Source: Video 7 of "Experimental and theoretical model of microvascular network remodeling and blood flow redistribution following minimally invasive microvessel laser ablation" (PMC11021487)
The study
The authors use a multiphoton laser to interrupt selected arteries and veins in the skin of living mice fitted with a dorsal skinfold window chamber, follow the vessel network for up to 30 days, and model its blood flow.

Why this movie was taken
It is the day 30 intravital view of ablation Region 2, where an artery was ablated and the large vein beside it was not. The mice are double transgenic (αSMA-DsRed/Tie2-GFP, FVB). Most of the movie is bright-field, with blood appearing red; near the end the microscope is switched to the DsRed channel, which shows smooth muscle cells. Single panel, circular field. A presumably marks the artery and V the vein. The yellow arrowhead marks the branch formed by the ablated artery; the blue arrowhead marks a smaller branch extending to the left. No clock or scale bar is visible in the supplied frames; the frame interval is not given.

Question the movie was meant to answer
How does blood move in the vessels around the ablation site at day 30, and where is smooth muscle found?

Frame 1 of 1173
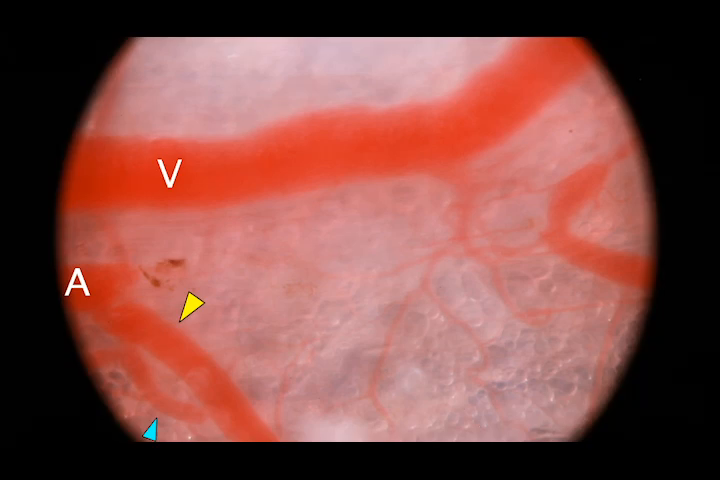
This is living mouse skin seen through a window chamber, thirty days after a laser interrupted the artery and spared the large vein beside it. Normally such an artery delivers blood through arterioles to capillaries, and venules return it to the paired vein. Smooth muscle wraps the artery thickly and sets its resistance, while veins carry a thinner, patchier coat. When an artery is cut, pressure and shear are redistributed, and in other tissues the side branches that gain flow widen and acquire more smooth muscle. The movie asks where blood now goes and, later through αSMA-DsRed, which walls are muscular.

Haemoglobin absorption makes the blood visible, and the vein is wide and filled across the whole field. The artery no longer runs on beside it: its trunk turns away into the broad, blood-filled branch at the yellow arrowhead, with a smaller branch at the blue one. Brown deposits next to the bend are probably haemosiderin left by macrophages clearing old bleeding, which would place the injury here. Beyond them, only fine vessels cross the tissue among fat cells, several converging on a short tributary of the vein. The wide bent vessel on the far side may be the artery's distal segment, but one frame cannot show that, or any flow direction.

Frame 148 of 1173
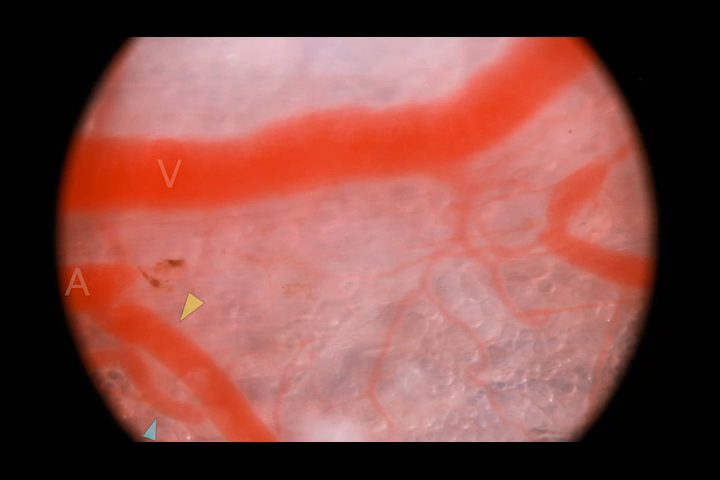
The network is perfused and holds its calibre over this interval: red cells stream through several vessels, while the artery, its two marked branches and the vein show no constriction, dilation or new bleeding. Arteriolar smooth muscle can change vessel diameter within seconds to minutes, but without a frame interval this steadiness cannot rule out slow vasomotion.

The trunk's wide blood column ends beside the brown deposits, yet it is not a complete dead end. Clumps of red cells leave its tip through a thin vessel that passes the deposits and enters the gap, so a little arterial blood still drains that way. Most of the trunk's blood must go or come by other routes. Beyond the gap, red cells run along the bent vessel's arm farther from the vein to the bend and leave through the arm nearer the vein, so it is a working channel. Fine vessels among the fat cells carry blood toward the vein's tributary, as venules would.

Cells in the two marked branches and the vein cannot be followed, probably because they travel too far between frames. The authors describe retrograde flow in the yellow-arrowhead branch at first, but these frames do not let me confirm it.

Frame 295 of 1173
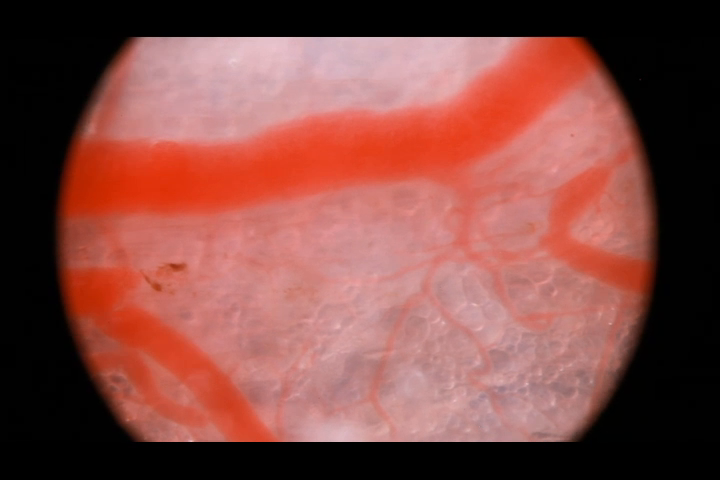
The vessels keep a steady pattern of flow and calibre over this interval: the artery, both of its branches, the vein and the fine vessels among the fat cells show no change of width or connection. The outlines of the fat cells sharpen between the vein and the fine vessels, but this follows a slight change of focus, not tissue remodelling.

That change of focus is a weak test of where the trunk goes. Its wide column still ends beside the brown deposits, and no wide continuation appears beyond, so loss of the main lumen is somewhat more likely, though a deeper course remains possible. The thin vessel at the tip keeps carrying red cells into the gap. On the far side, the wide bent vessel has a short point at its bend, facing the gap, where fine vessels approach it. Its red cells still enter by the arm farther from the vein and leave by the arm nearer the vein, so it is supplied from outside this field. The point could be where the severed artery once joined, but an ordinary branch point would look similar. Flow in the yellow-arrowhead branch still cannot be read.

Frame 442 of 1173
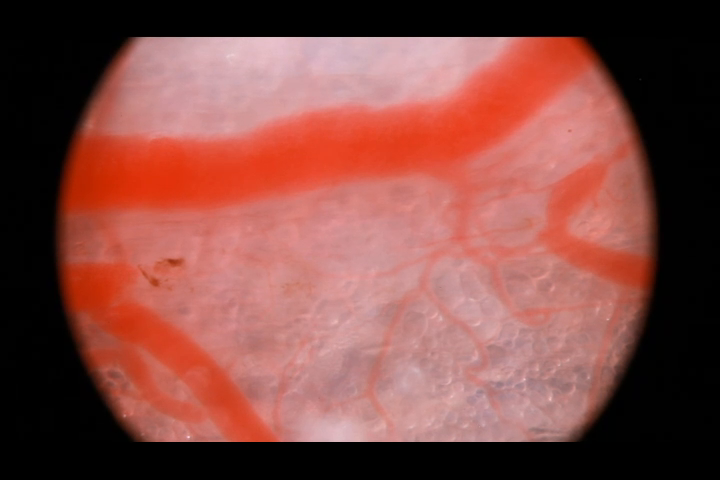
The circulation shows no visible change in tone, and flow continues. The artery, its two marked branches, the vein and the fine vessels keep their calibre and connections, so there is no sign of vasoconstriction or new bleeding. Midway, the focal plane moves to fat cells on the far side of the vein and then returns, briefly blurring the fine vessels and the brown deposits together. The deposits therefore lie at about the depth of the fine vessels.

No wide continuation of the arterial trunk appears in that other plane, which further weakens the idea of a deeper course without excluding it. Fainter brown marks also lie within the gap and beside the point of the bent vessel. If these too are haemosiderin, old bleeding reached across the gap, as expected if the artery once spanned it. Red cells still pass from the trunk's tip into the gap, and from the bend into the bent vessel's arm nearer the vein. Fine vessels approach both that vessel's point and the vein's tributary, so blood may pass between them through small channels, but cells in that link are not clearly followed here.

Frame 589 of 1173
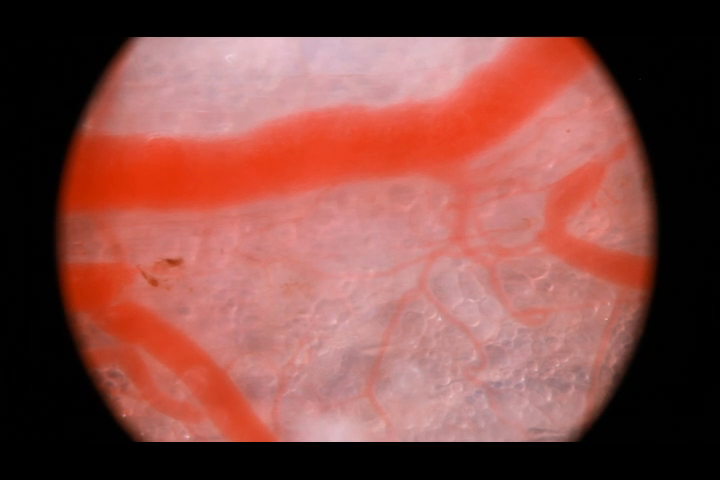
The vessels hold their calibre and connections again, with no sign of constriction, dilation or fresh bleeding. The brief blurring of the fine vessels is a passing focus change, and their paths and flow directions are the same afterward, so it is not a loss of perfusion. The arterial trunk still ends beside the brown deposits, with red cells leaving its tip only through the thin vessel there.

The fine vessels curve around groups of fat cells, as small vessels supplying adipose tissue usually do, and they can now be read as drainage. Red cells enter from the far edge through a slender strand, pass round a tight hairpin and run to the junction at the vein's tributary, and two other fine vessels bring blood up from the fat to the same place. These vessels are therefore probably venules collecting into the vein, rather than a bypass supplying the lost artery. Such tortuosity can follow remodelling after altered flow, but ordinary vessels packed around fat cells also bend. A separate small-calibre link across the gap remains possible.

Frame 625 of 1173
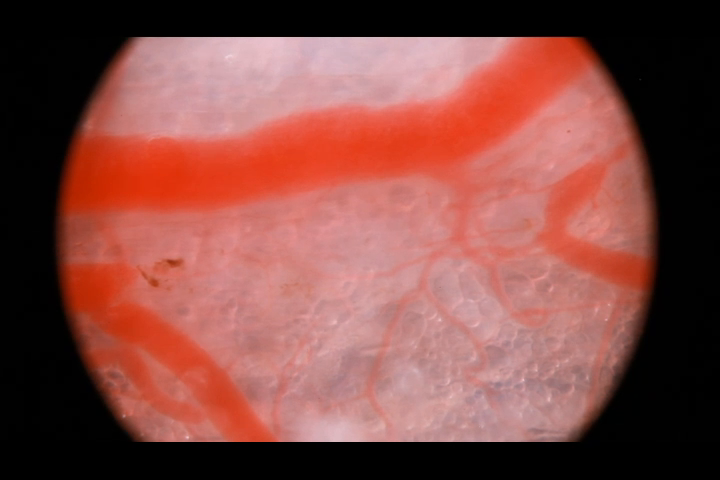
The circulation stays in a steady state over this short interval. The artery, its two branches, the vein and the fine vessels keep their calibre and filling, and the brown deposits do not spread, so nothing suggests constriction or renewed bleeding. Slight softening of the fat cells and fine vessels is focus, not lost perfusion.

The trunk's blood column tapers to a short point facing the deposits, and this is where the thin outlet leaves with its red cells. A wide artery narrowing abruptly into such a vessel fits loss of the main lumen beyond the yellow-arrowhead branch, with a small channel either surviving or newly grown. The faint vessel from the vein's edge runs obliquely to about this point. It could be a small connection to the vein, which would let some arterial blood bypass the capillaries, but a vessel simply crossing at another depth would look the same, and its own red cells are not resolved. Over the recording so far, weak motion also suggests that blood passes from the bent vessel's point toward the tributary junction, and from near there into the gap.

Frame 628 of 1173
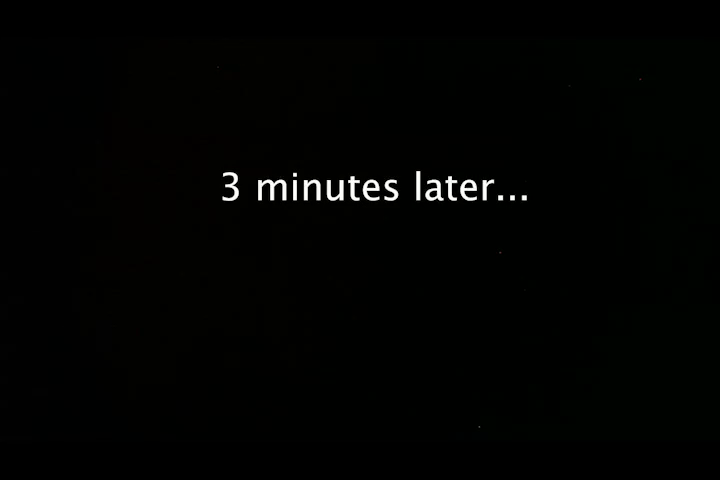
The circulation is not observed here: the recording cuts to a card reading "3 minutes later...", so the dark field says nothing about perfusion. In the last view before the cut, the artery, its two branches and the vein were still wide and filled with blood.

The card gives the first real time interval, and it suits one kind of response. In three minutes, arteriolar smooth muscle can constrict or relax, and blood can pass through a mouse's whole circulation many times. Growing a new vessel or adding smooth muscle to a wall generally takes days. If calibre or filling differs when the tissue returns, a change in tone, pressure or flow would therefore be the likely cause, rather than remodelling around the old injury. If the vessels look the same, sustained constriction becomes less likely, but a brief cycle of vasomotion could have come and gone unseen.

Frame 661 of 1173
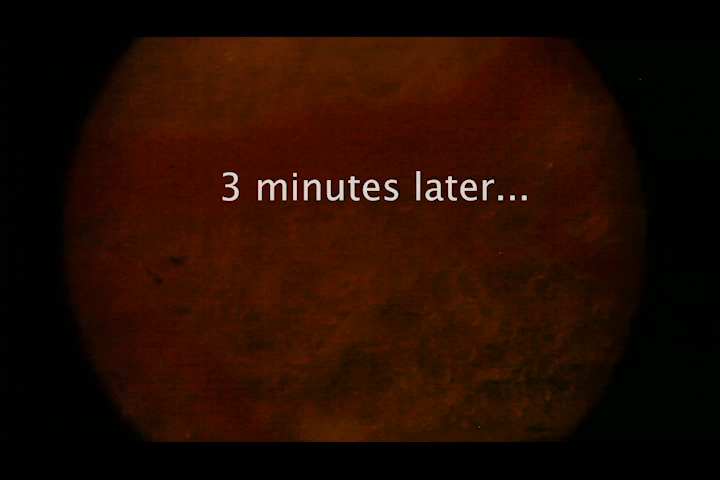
The circulation is coming back into view after the three-minute cut, and the large vein still holds blood: a broad band of haemoglobin absorption crosses the tissue, so the vein has not emptied or collapsed. The gradual brightening is the recording fading in, not blood refilling the vessels.

Dark, compact marks lie on the same side of the vein as before and probably are the haemosiderin deposits, which would make this the same injury site. No obvious new pool of blood surrounds them. Beyond them, a dim blood-coloured area could be the artery and its branches, but their walls and the tapering end are not resolved. Fat cells show outlines on the other side of the field, while the fine vessels between them are too faint to trace.

The test set up by the three-minute gap is therefore only partly answered. Venous filling persists, but arterial tone cannot yet be compared, and filling alone still does not show flow.

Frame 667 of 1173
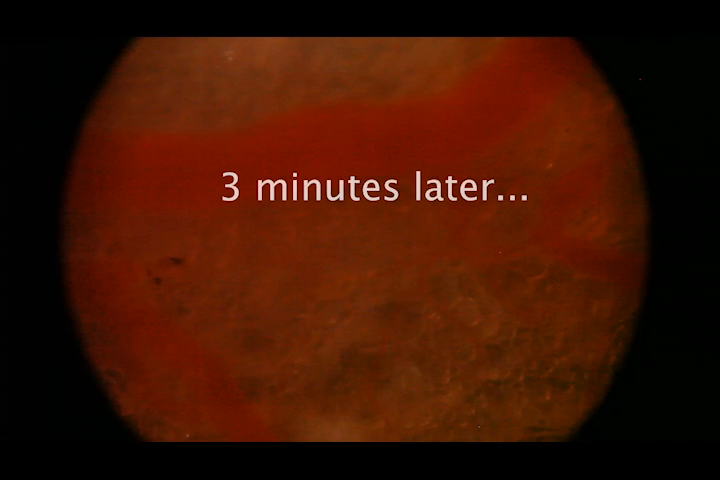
The wide vessels on both sides of the injury still carry blood after the three-minute gap. As the recording fades in further, haemoglobin absorption picks out the arterial trunk bending beside the dark deposits into its broad branch, and, on the far side, the bent vessel with its point facing the gap. With the vein, these match the earlier layout, so this is the same site, and the dim area beyond the deposits in the last note was indeed the artery and its branch.

The artery has not closed down, which argues against a strong, sustained constriction by its smooth muscle. A modest change in tone could still be missed, because the vessel edges are soft and the trunk's tapering end is not resolved. The fine vessels among the fat cells cannot be traced either, probably because of focus and the fade, so their absence is not evidence of lost perfusion. Red cells cannot be followed in these few dim frames, so a change in flow during the gap is still possible.

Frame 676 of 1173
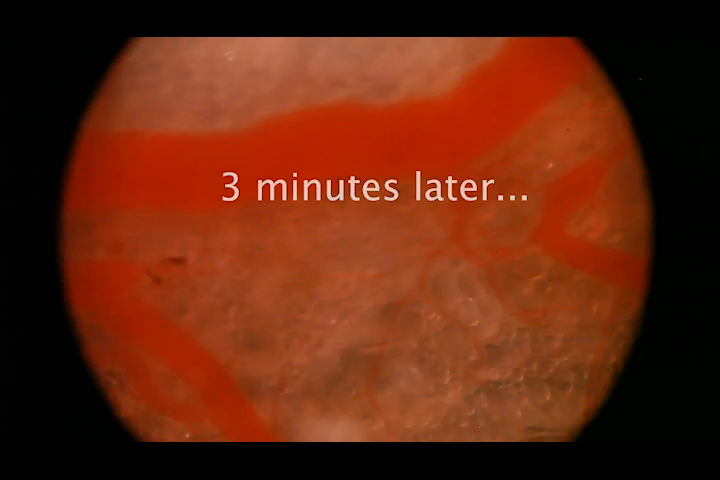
The microcirculation has kept its blood-filled layout across the three-minute gap, in the fine vessels as well as the wide ones. As the recording brightens, small vessels reappear among the fat cells and converge on the vein's short tributary, so their absence in the last note was dimness rather than lost perfusion. The arterial trunk, its broad branch and the bent vessel across the gap also show clear edges and no obvious narrowing, which makes a sustained constriction by arterial smooth muscle less likely still. A brief cycle of vasomotion could have passed unseen.

The trunk still ends beside the brown deposits, and no wide channel crosses the gap. Thin blood-filled strands lie between the tributary and the point of the bent vessel, so a small-calibre connection there remains plausible, though vessels overlapping at different depths could look the same. Too few frames are bright enough to follow red cells, so unchanged layout does not yet mean unchanged flow.

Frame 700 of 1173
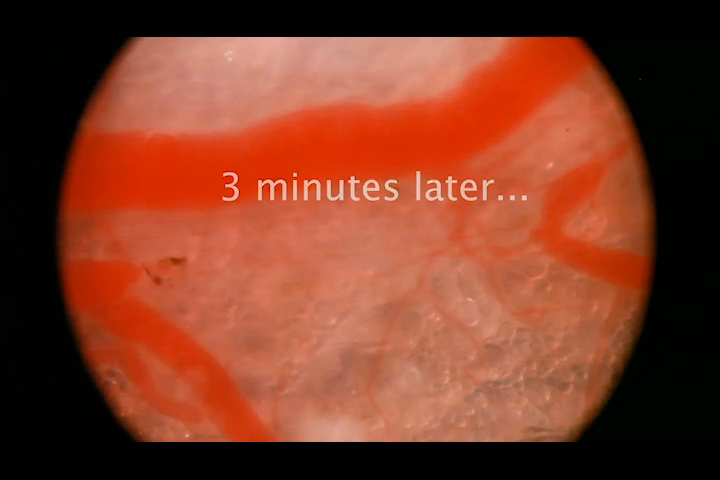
The vessels keep their calibre and filling here: the brightening is the fade-in, and the artery, its branches, the vein and the fine vessels look as wide as before. With more light, the trunk's tapering end beside the brown deposits is resolved again and looks as it did before the three-minute gap. The main lumen has neither reopened nor withdrawn, as expected of a lasting closure rather than a spasm, which could relax within minutes.

Across the gap, the hairpin among the fat cells is filled again, and a slender vessel runs from near the bent vessel along the edge of the tissue. The bent vessel's arm nearer the vein narrows into thinner vessels and still carries red cells away from the bend, so the vessel is part of a conducting network rather than a blind distal end. The red cells in this arm now travel about twice as far per frame as before the gap, with no matching change in width. That suggests a higher driving pressure or lower resistance elsewhere, though faster playback is not yet excluded. Flow in the artery's marked branches is not yet readable.

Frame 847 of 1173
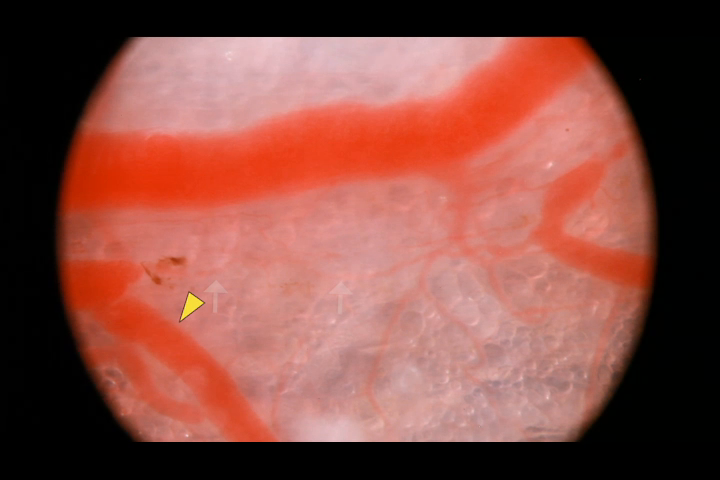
Flow in the yellow-arrowhead branch becomes readable, and it runs away from the arterial trunk, the direction expected of an artery feeding its branch. At first the red cells move about a quarter of the branch's width every two frames, and they slow toward the end of the interval. A second stream enters the same branch from its far end and runs the opposite way, and the two meet close to the mouth of the blue-arrowhead branch. That smaller branch is therefore probably their common outlet, though its own cells are not resolved.

Opposing streams mean that pressure reaches this branch from both the trunk and a collateral supply, so a small shift in either could reverse a segment. In a model of mouse brain networks, occlusion likewise reverses some arteries and moves the watershed [PMC10621965]. The authors describe retrograde flow before the pause, so the trunk-side part has probably reversed, with no visible change in calibre. The strand feeding the hairpin keeps its earlier speed, which argues against a mere change of playback.

Two faint arrows are appearing in the gap. One points to the end of the thin vessel carrying red cells out of the trunk's tip, the other near the fading strand from the tributary junction. The gap holds small vessels, at least one of them perfused, not a rebuilt artery, and whether they join is unresolved.

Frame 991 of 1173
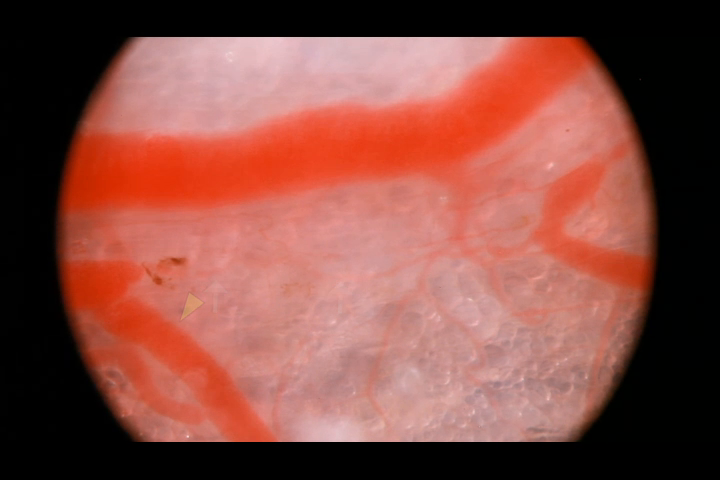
The two opposing streams in the yellow-arrowhead branch persist, but the one from the trunk has slowed to about half its earlier speed. The stream from the far end keeps its pace, and they still meet near the mouth of the blue-arrowhead branch. Red cells in the thin vessel at the trunk's tip also slow while continuing into the gap. Because both slowing routes are fed by the trunk and the vessels keep their calibre, a fall in pressure at the trunk is a plausible cause, though rising back-pressure could also act. This flow is unstable rather than settled. The slight shifts in sharpness are focus, not a vascular response.

The two arrows became solid and have now almost faded, and the tissue they marked holds no wide blood column. The strand from the tributary junction still fades before reaching the trunk. A small blood-tinted patch among the deposits lies on the course of the thin outlet and is probably part of it.

Bright-field shows only blood, so a collapsed or scarred arterial wall could persist in the gap unseen. αSMA-DsRed could test this: labelled smooth muscle there would suggest a surviving wall remnant or muscular small vessels, while its absence would fit loss of the muscular trunk.

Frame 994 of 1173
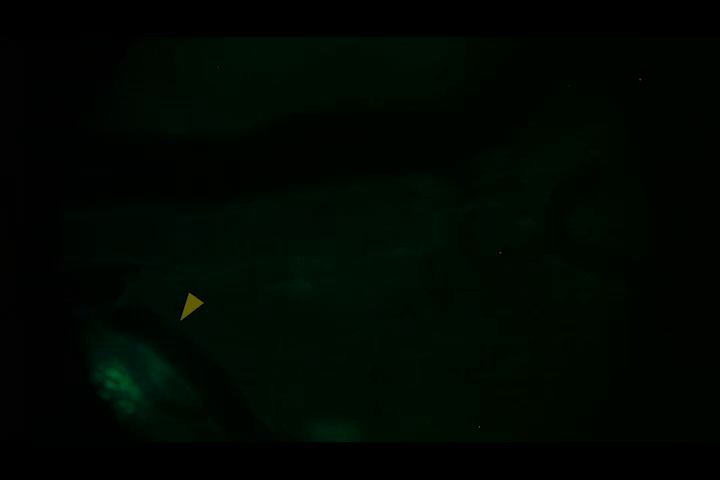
The circulation is now seen as a silhouette: the recording cuts from bright-field to dim fluorescence, and blood absorption probably leaves the vein, arterial trunk, yellow-arrowhead branch and bent vessel dark against glowing tissue. They keep their layout, so the darkness is the switch in imaging, not emptying.

This looks more like the GFP channel than DsRed, yet no bright endothelial lining is resolved. The diffuse glow may be tissue autofluorescence mixed with weak Tie2-GFP, so it says nothing yet about smooth muscle. The strongest signal, on the outer side of the blue-arrowhead branch, comes from rounded cells that are probably adipocytes; a weaker glow fills the tissue between the two branches.

Small glowing patches match the fainter brown marks in the gap and near the bent vessel's point. Iron pigment alone usually fluoresces weakly, so these may be macrophages holding ceroid or lipofuscin after digesting old blood, or Tie2-GFP-positive cells. No wide dark vessel crosses the gap, which agrees with the missing trunk.

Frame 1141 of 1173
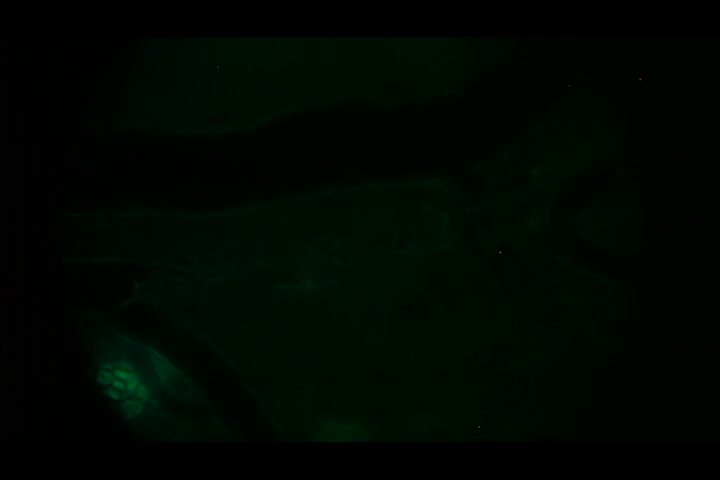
The vessels hold their shape and calibre, but better focus now reveals their walls: thin fluorescent lines edge the blood silhouettes of the vein, the arterial trunk, the yellow-arrowhead branch and part of the bent vessel. If this is the GFP channel, Tie2-GFP endothelium probably contributes, so the missing lining in the last note was at least partly a matter of focus. Elastin and collagen autofluorescence could draw similar edges. The line is no thicker on the artery than on the vein, so it gives no sign of a heavier arterial muscle coat, and αSMA-DsRed is still not recognisable.

The trunk's dark blood column ends against glowing tissue, and a short fluorescent strand fills the angle between it and the branch, as a scar or endothelium-covered stump might. Past the tip, the first broken streaks follow the thin vessel that carried red cells out of the trunk in bright-field, so they are probably its wall and may be endothelial. Farther on, streaks and the glowing patch line up toward the tributary junction, along the artery's probable lost course. Those could be more small vessels, collapsed wall or pigment-laden macrophages, but they enclose no wide lumen.

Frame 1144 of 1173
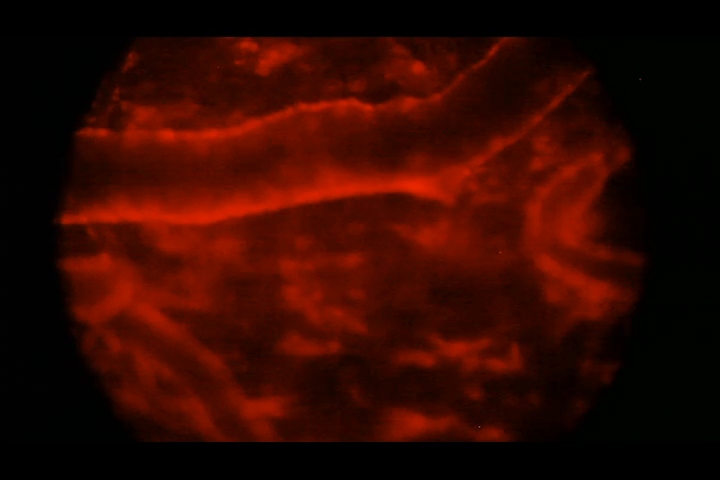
The smooth muscle now shows itself as the microscope switches to αSMA-DsRed. Labelled muscle lines both sides of the vein and extends into the mouth of its short tributary. It also follows the arterial trunk, the yellow-arrowhead branch and the bent vessel in broader, softer bands. This vein's coat looks more continuous than the patchy venous coat I described at the start. Its brightness does not prove it is more muscular than the artery, because the arterial walls are probably out of focus and edge-on walls look brighter.

The label turns from the trunk into its branch, so the surviving route is muscular and could probably regulate its own resistance. Within the gap, the signal breaks into diffuse patches with no paired walls joining the trunk to the bent vessel, which supports loss of the muscular trunk. The patches could be small muscular vessels, wall remnants, αSMA-positive myofibroblasts in scar, or autofluorescence. Muscle coverage does not reveal flow direction.

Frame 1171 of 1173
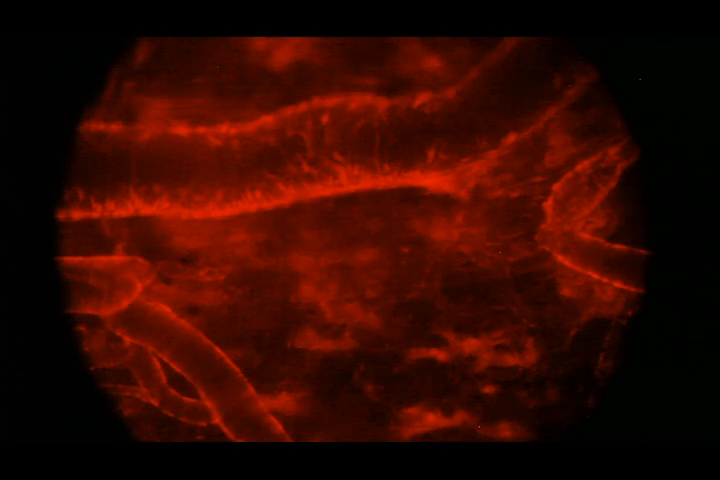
The arterial muscle coat comes into focus, and its thick part ends with the trunk. αSMA-DsRed edges the trunk and curves around its rounded tip beside the old deposits, while the same coat continues into the yellow-arrowhead branch. This is the strongest support yet for a healed stump of the main artery, with the branch as the remaining muscular route. The stump is not fully sealed, because red cells left its tip through a thin vessel in bright-field. A short labelled strand lies at the far end of that vessel's visible course, so the outlet may have contractile cells of its own. Thin labelled walls also line the smaller branch that joins the yellow-arrowhead branch, probably the blue-arrowhead vessel, so both are likely arterioles able to adjust resistance. Where their opposing streams meet could therefore depend on muscle tone.

The vein's coat now breaks into short, finger-like cells reaching over its surface, with sparse strands crossing it. The continuous coat in my last note was thus largely an edge-on view, and the venous muscle is patchy after all.

The bent vessel's walls sharpen too, but beyond its point there are only fine streaks and diffuse patches. No paired muscular walls span the gap, so the trunk was not rebuilt here by day 30. Thin bypass vessels remain possible.

